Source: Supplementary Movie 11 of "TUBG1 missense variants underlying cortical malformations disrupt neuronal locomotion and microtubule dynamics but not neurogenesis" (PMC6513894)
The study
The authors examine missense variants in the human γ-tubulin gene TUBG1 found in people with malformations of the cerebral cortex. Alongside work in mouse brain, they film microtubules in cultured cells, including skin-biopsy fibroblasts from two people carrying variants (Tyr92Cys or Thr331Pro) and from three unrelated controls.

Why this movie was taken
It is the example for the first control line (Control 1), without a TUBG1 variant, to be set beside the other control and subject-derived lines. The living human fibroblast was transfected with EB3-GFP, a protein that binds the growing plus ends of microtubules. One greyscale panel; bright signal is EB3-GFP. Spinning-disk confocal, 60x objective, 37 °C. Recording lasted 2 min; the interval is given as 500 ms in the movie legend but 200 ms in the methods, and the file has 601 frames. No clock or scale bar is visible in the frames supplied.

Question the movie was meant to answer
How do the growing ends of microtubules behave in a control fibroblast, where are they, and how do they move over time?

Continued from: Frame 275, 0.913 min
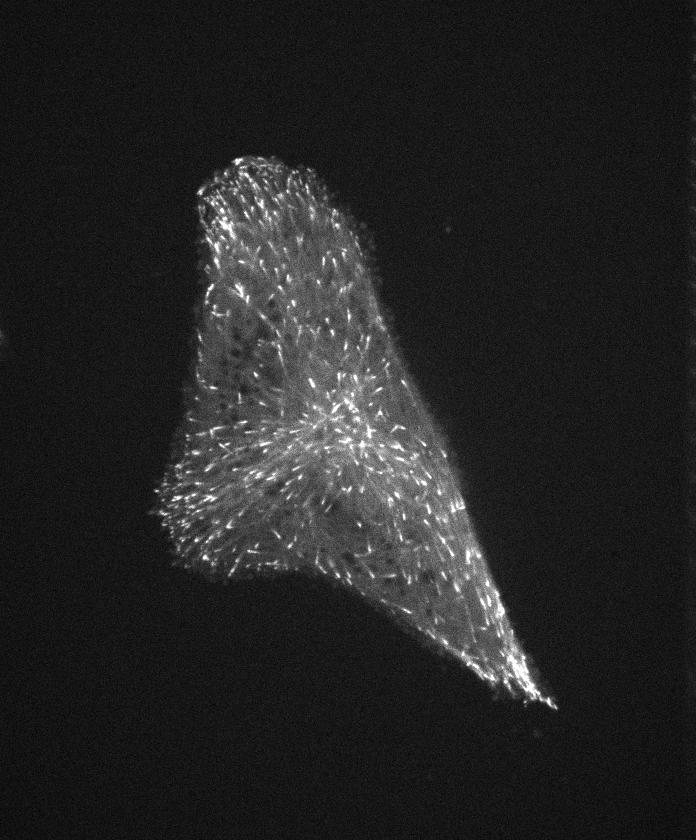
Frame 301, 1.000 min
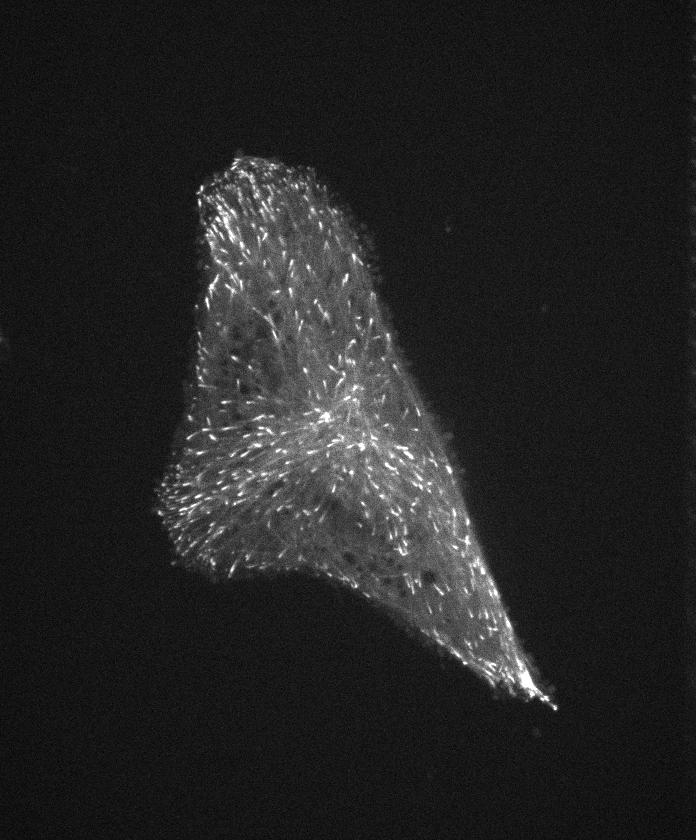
The burst from the cell centre eases as its plus ends grow away, leaving two compact bright spots. The mixed-angle comets toward the far lobe and long straight margin spread and thin, leaving hazy filaments. From midway on, a bright cluster builds and holds its place where those filaments converge. The second spot, on the tapering-process side, is the fixed focus seen before and probably the centrosome. Because comets keep streaming outward around both, the new cluster could be a second nucleation site, perhaps Golgi, or a place where rescued or crossing ends overlap.

Along the side of the dimmer area facing the long straight margin, comets gather into a short column directed toward the concave margin and tapering process, probably ends steered around the nucleus.

On the far lobe's concave side, the hooked path opens into a line along the edge, and further comets appear on the curved filament leading to it. Successive ends therefore probably share that bent route before following the cortex. The outline holds.

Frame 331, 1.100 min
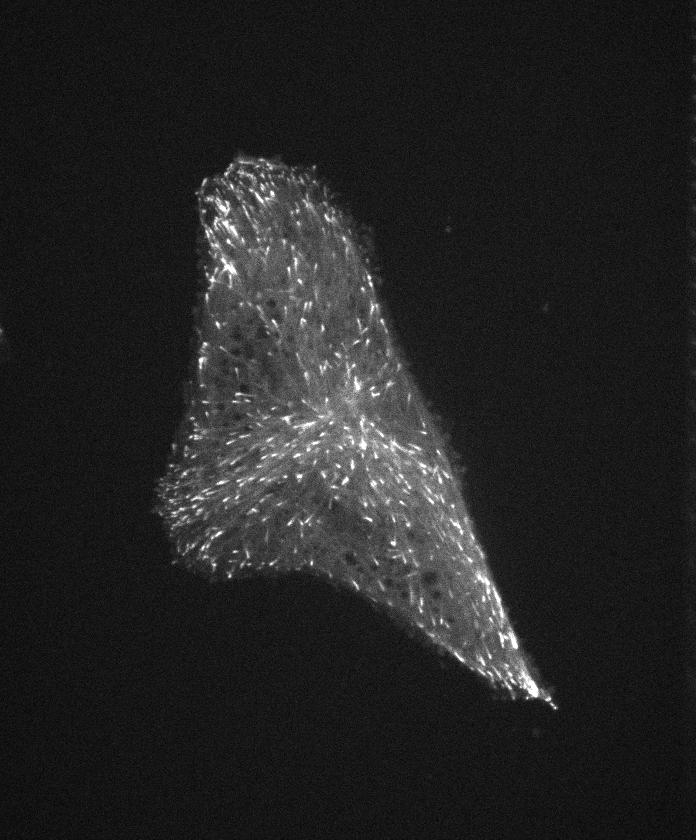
The two bright spots at the cell centre part ways. The cluster where the faint filaments converge peaks early and fades by the second half, leaving a hazy area as comets spread into the broad side lobe; it was therefore a gathering of ends lasting some seconds. The focus on the tapering-process side persists, as a centrosome should, and comets near it draw out into a short column. From there, plus ends fan along and partly over the dimmer area's edge, where short comets are denser by the end. Nucleation or rescue near the centrosome or Golgi probably feeds this, although ends crossing in focus could contribute. A few new comets also leave the haze toward the far lobe.

The column beside the dimmer area scatters by mid-interval, so its ends shared that route only briefly.

On the far lobe's concave side, comets at differing angles build into a bright knot just inside the edge. Microtubules there probably converge and cross where the cell narrows; local nucleation is possible, but no outward burst supports it. The outline holds.

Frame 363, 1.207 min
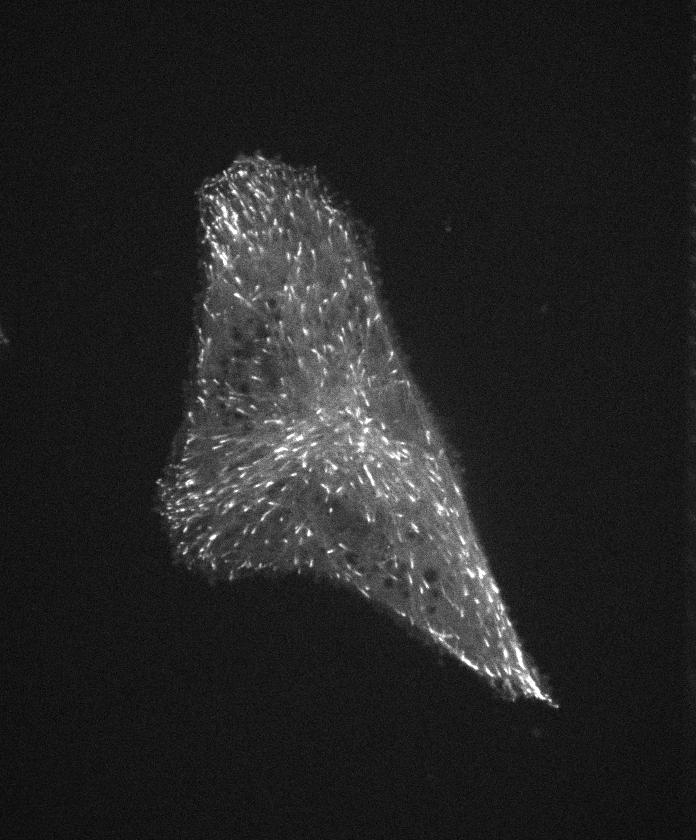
The cell centre supplies the broad side lobe most heavily, with comets on that flank as dense as at any time so far early in the interval, while a smaller group heads for the far lobe. Short comets build into a column on the far-lobe side of the convergence point by mid-interval, then draw apart up the lobe. By the end, bright comets crowd the side facing the dimmer area, so several flanks can be active close together in time. Staggered nucleation or rescue near the centrosome probably explains this, although births remain unresolved.

Farther along the far lobe, comets briefly line up in a loose crosswise row before separating, perhaps ends of an earlier group arriving together, though their origin cannot be traced.

The bright knot on the concave side keeps building to mid-interval or slightly later, then opens into roughly parallel comets directed toward the lobe's end. This favours microtubules converging where the cell narrows over a lasting nucleation site. The outline holds.

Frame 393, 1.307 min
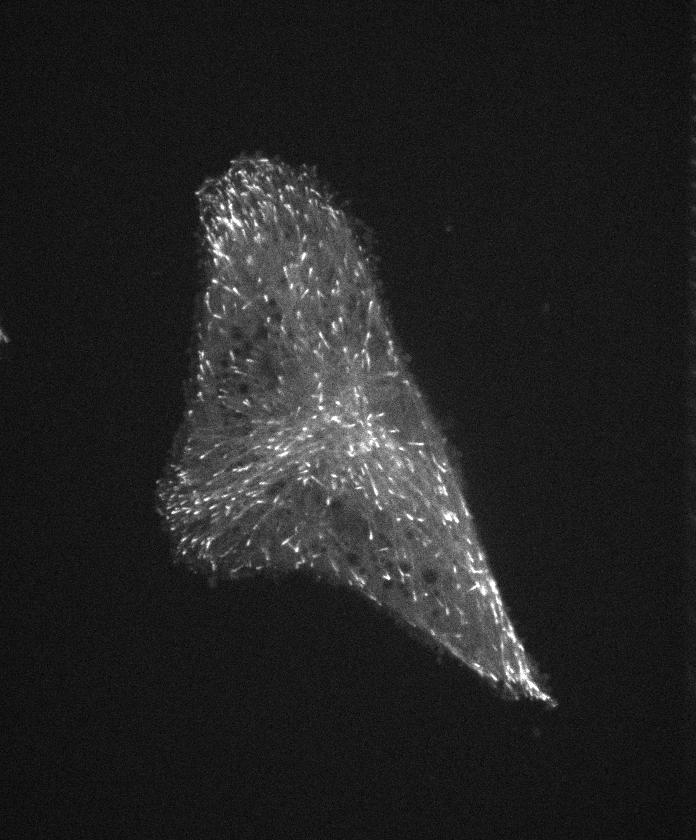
The cell centre keeps supplying plus ends, now mostly on the side facing the long straight margin and tapering process. Comets crowding near the dimmer area draw apart by mid-interval, then short, bright ones gather again around the convergence of the faint filaments. By the end a few point almost sideways toward the long straight margin, while a sparse set heads into the far lobe. Staggered nucleation or rescue near the centrosome still fits, with births unresolved.

Near the concave margin, two comets meet at an angle in a V that persists and shifts slightly toward the edge. These are probably ends on crossing microtubules, since no further comets emerge there to suggest a nucleation site.

Along the long straight margin, compact bright clumps appear late near the base of the tapering process, one with a comet lying across the aligned stream. Oblique or buckled microtubules probably meet the cortical bundle there, though overlap would look similar. The outline holds.

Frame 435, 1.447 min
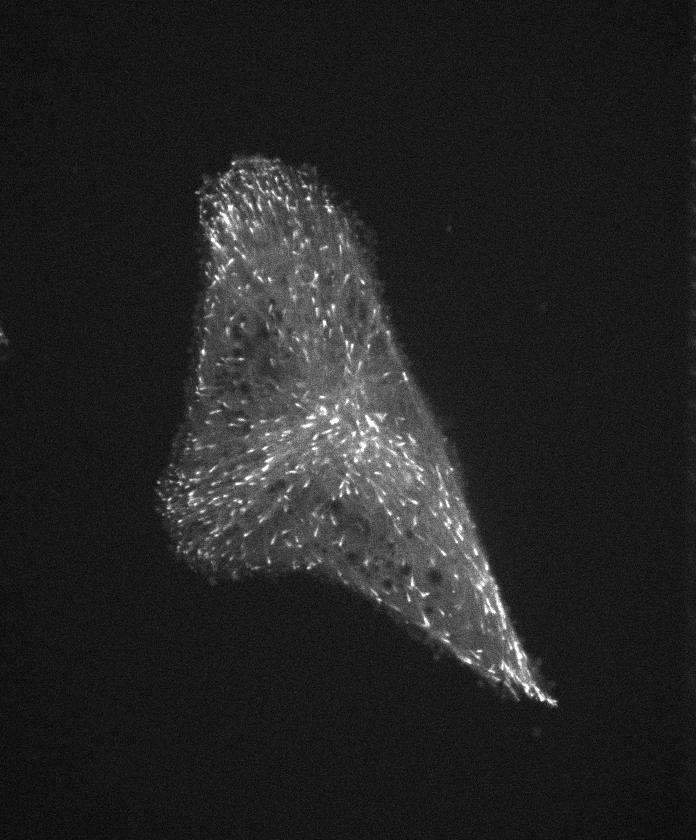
The cell centre refills: the comets it holds rise from about ten to about fifteen, mostly on the sides facing the broad lobe, long straight margin and dimmer area. The sideways-pointing comets seen earlier stand out more midway, then thin as they spread toward the long straight margin. Meanwhile, a sparser set of comets follows faint filaments that diverge from the convergence point into the base of the far lobe. Bright comets cluster both at that point and around the fixed focus on the tapering-process side, consistent with continued nucleation or rescue near the centrosome, though births remain unresolved.

From mid-interval, a small knot of short comets gathers at the edge of the dimmer area nearest the centre and lasts to the end. These ends probably slow, cross or bend where microtubules meet the nucleus, if that is what the dimmer area is; local nucleation is possible, but no burst leaves the knot.

Along the long straight margin, the compact clumps resolve early into separate, aligned comets, favouring brief overlap over a stable structure. The outline holds.

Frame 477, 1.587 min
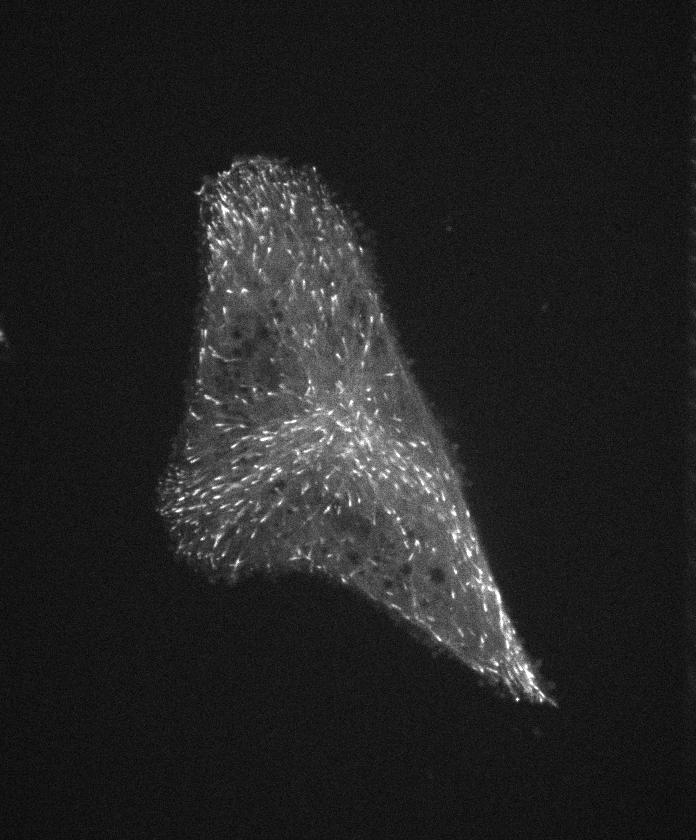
The cell centre stays well supplied while the array around it settles into an orderly radial pattern. Bright comets crowd the convergence point early, then space out, yet the number of comets in the centre holds steady at about fifteen, so departures and new starts are close to balance. By the end, well-spaced, nearly parallel rows run into the broad side lobe and along the long straight margin toward the tapering process, and more comets face the far lobe. Nucleation or rescue near the centrosome probably continues unabated, though births remain unresolved.

The knot at the dimmer area's edge loosens by mid-interval as its comets spread along and over that edge. This favours ends that briefly met there over a lasting nucleation site.

On the far lobe's concave side, comets again trace a curved path in the second half, with a faint filament behind them, so microtubules repeatedly bend near that margin. A lone comet near the long straight margin points almost sideways toward the edge, showing that some growth still cuts across the aligned stream. The outline holds.

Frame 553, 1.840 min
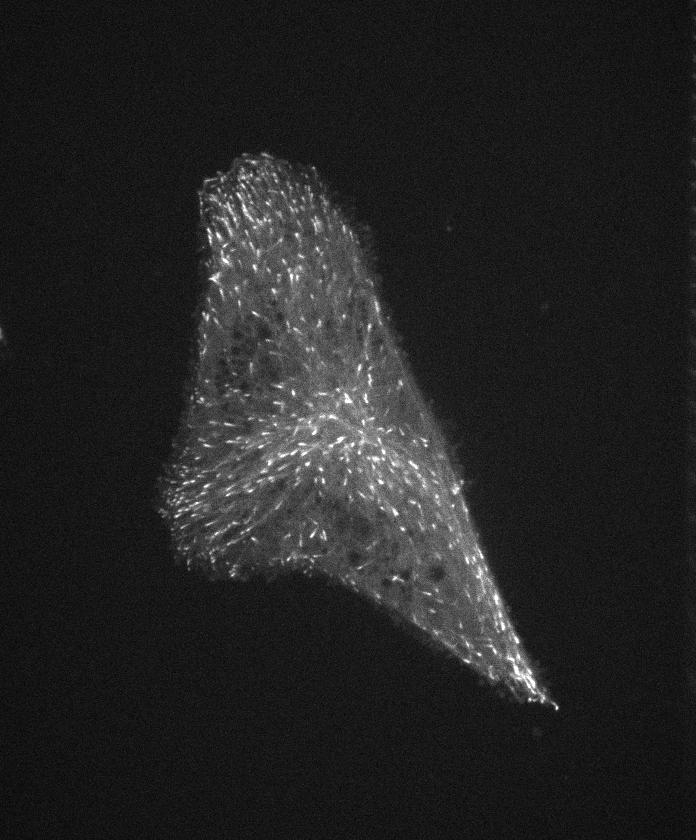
The cell centre keeps up a steady supply, with no clear lull: it holds roughly thirteen to seventeen comets throughout. Only their arrangement changes. From mid-interval, short comets at mixed angles stand out on its far-lobe side and remain to the end, while rows of plus ends keep streaming into the broad side lobe. Continuing nucleation or rescue near the centrosome still fits, with births unresolved.

The lone sideways end nears the long straight margin early, on a faint filament leading back toward the centre, then its comet vanishes. It probably paused or began shrinking at the cortex, though it could have left focus.

Short comets crowd the dimmer area's edge, then spread apart. A small group later lies nearer the concave margin, probably ends that crossed over or under the nucleus.

On the far lobe's concave side, the curved path disappears and a compact angular cluster forms late farther along, probably crossing microtubules. The outline holds.

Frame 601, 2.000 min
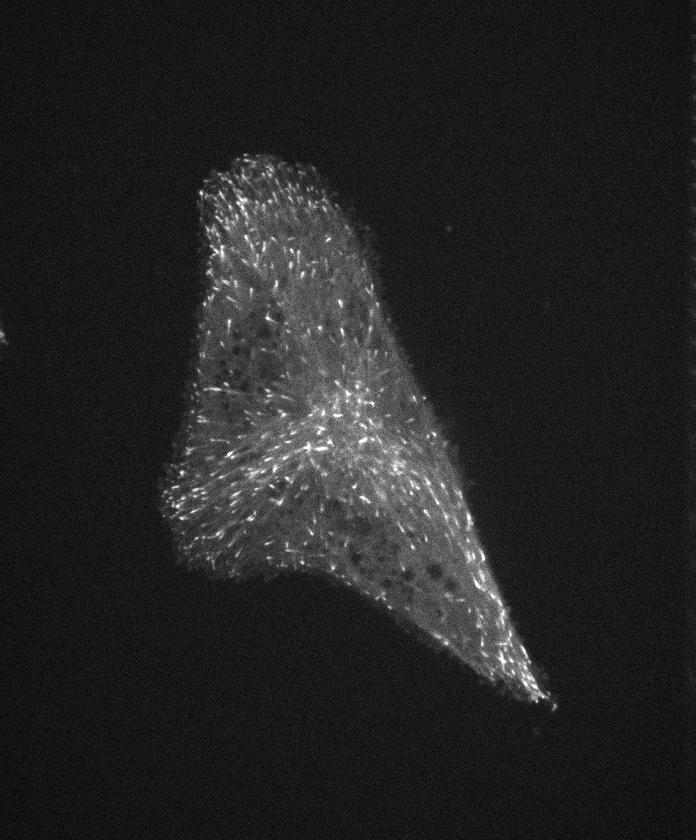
The cell centre renews its supply of growing ends once more, and the recording closes with the array's layout still in steady state. The mixed-angle comets on its far-lobe side move off and leave converging filaments and a haze by mid-interval. Short comets then gather there again, with another bright group on the side facing the broad lobe. The fixed focus on the tapering-process side dims, perhaps slipping out of the focal plane or losing EB3. Such lulls and refills fit ends leaving a centrosome at irregular, independent moments, though without a marker or visible births a Golgi contribution remains possible.

Near the far lobe's concave side, several nearly parallel ends grow almost sideways toward the margin, extending the radial pattern there. The angular cluster farther along and the small group near the concave margin both disperse, favouring transient meetings over lasting nucleation sites.

The cell still renews a largely radial, margin-guided array without visibly reshaping. Its plus ends, however, now advance about one fifth more slowly than at the start. Illumination alone can slow microtubule growth in cultured cells (PMC4611486), so this is probably an effect of imaging, but cooling or a real change in the cell is possible. Absolute speed needs a confirmed frame interval and scale.

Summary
This fibroblast continuously renews its microtubules inside a nearly fixed cell shape. EB3-GFP marks plus ends only while they add tubulin, so comets report growth; pauses and shrinkage go largely unseen. From 0.000 min, comets fan from a central region into two broad lobes and a tapering process, crowding at their margins. About nine in ten tracked ends grow within 60° of straight outward. One bright focus, on the tapering-process side of the centre, stays in place from about 0.1 to 1.9 min while comets stream past; it is probably the centrosome. Output from the centre varies: a group advances toward the far lobe around 0.253 min and separates by 0.333 min, the centre is sparse until about 0.72 min, then fuller and more star-like around 0.8–1.1 min, and well supplied again from about 1.4 min. No birth was resolved. Some ends curve along the cortex, cross the main array or pass over the dimmer area. Most local knots and fans disperse within seconds, so they are probably crossing microtubules. Growth slows by about one fifth over the recording. The broad lobe's margin sits only slightly farther inward at the end.

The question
The movie answers most of it. Location is clear: growing ends occur throughout the cell, concentrated at the centre, along lobe margins and in the tapering process (0.000, 0.720, 2.000 min). Movement is clear in pattern: most traceable ends advance outward from one central region, only about 3% head back toward it, and a minority take oblique, curved or crosswise paths (crosswise comet at 0.333 min). The general layout persists to 2.000 min. Relative speed can be followed, and it falls. Absolute speed, growth lifetime and nucleation rate are not answered, because the frame interval is uncertain, no scale is shown and crowded comets are lost and re-found. One control cell also cannot show what a TUBG1 variant changes.

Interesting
First, plus ends slow steadily, by about 20% from first to last. Dimming or blurring the early frames does not reproduce this, and the Control 2 and 3 cells also slow, by about 16% and 11%. Illumination is a likely cause, since 488 nm light slows EB1-marked ends in other cultured cells (PMC4611486); cooling is possible. The slowing is well supported, its cause is not. Repeating at several light doses with the stage temperature logged would separate these, and variant lines should be compared at matched times.

Second, the centre alternates between crowded and sparse phases (0.000, 0.333, 0.813, 2.000 min). Traced departures are no more variable than independent, random ones would be, so no pulsed nucleation is needed, although crowding limits this test. Centrosome and Golgi markers, with regrowth after nocodazole washout, would show whether the fixed focus is the source.

Third, the lobe ends and tapering tip dim more than the centre: relative to the whole cell, the tip loses about a fifth of its signal while the centre does not lose any. Uniform bleaching would keep these ratios. Shorter, slower comets or a small focus tilt may add to it; in other cultured cells comet length rises with growth speed (PMC8606533). Comet length and count beside a stable tubulin label would test this. Round EB3-poor spots, probably vacuoles, endosomes or lipid droplets, are present from the start in similar number throughout.

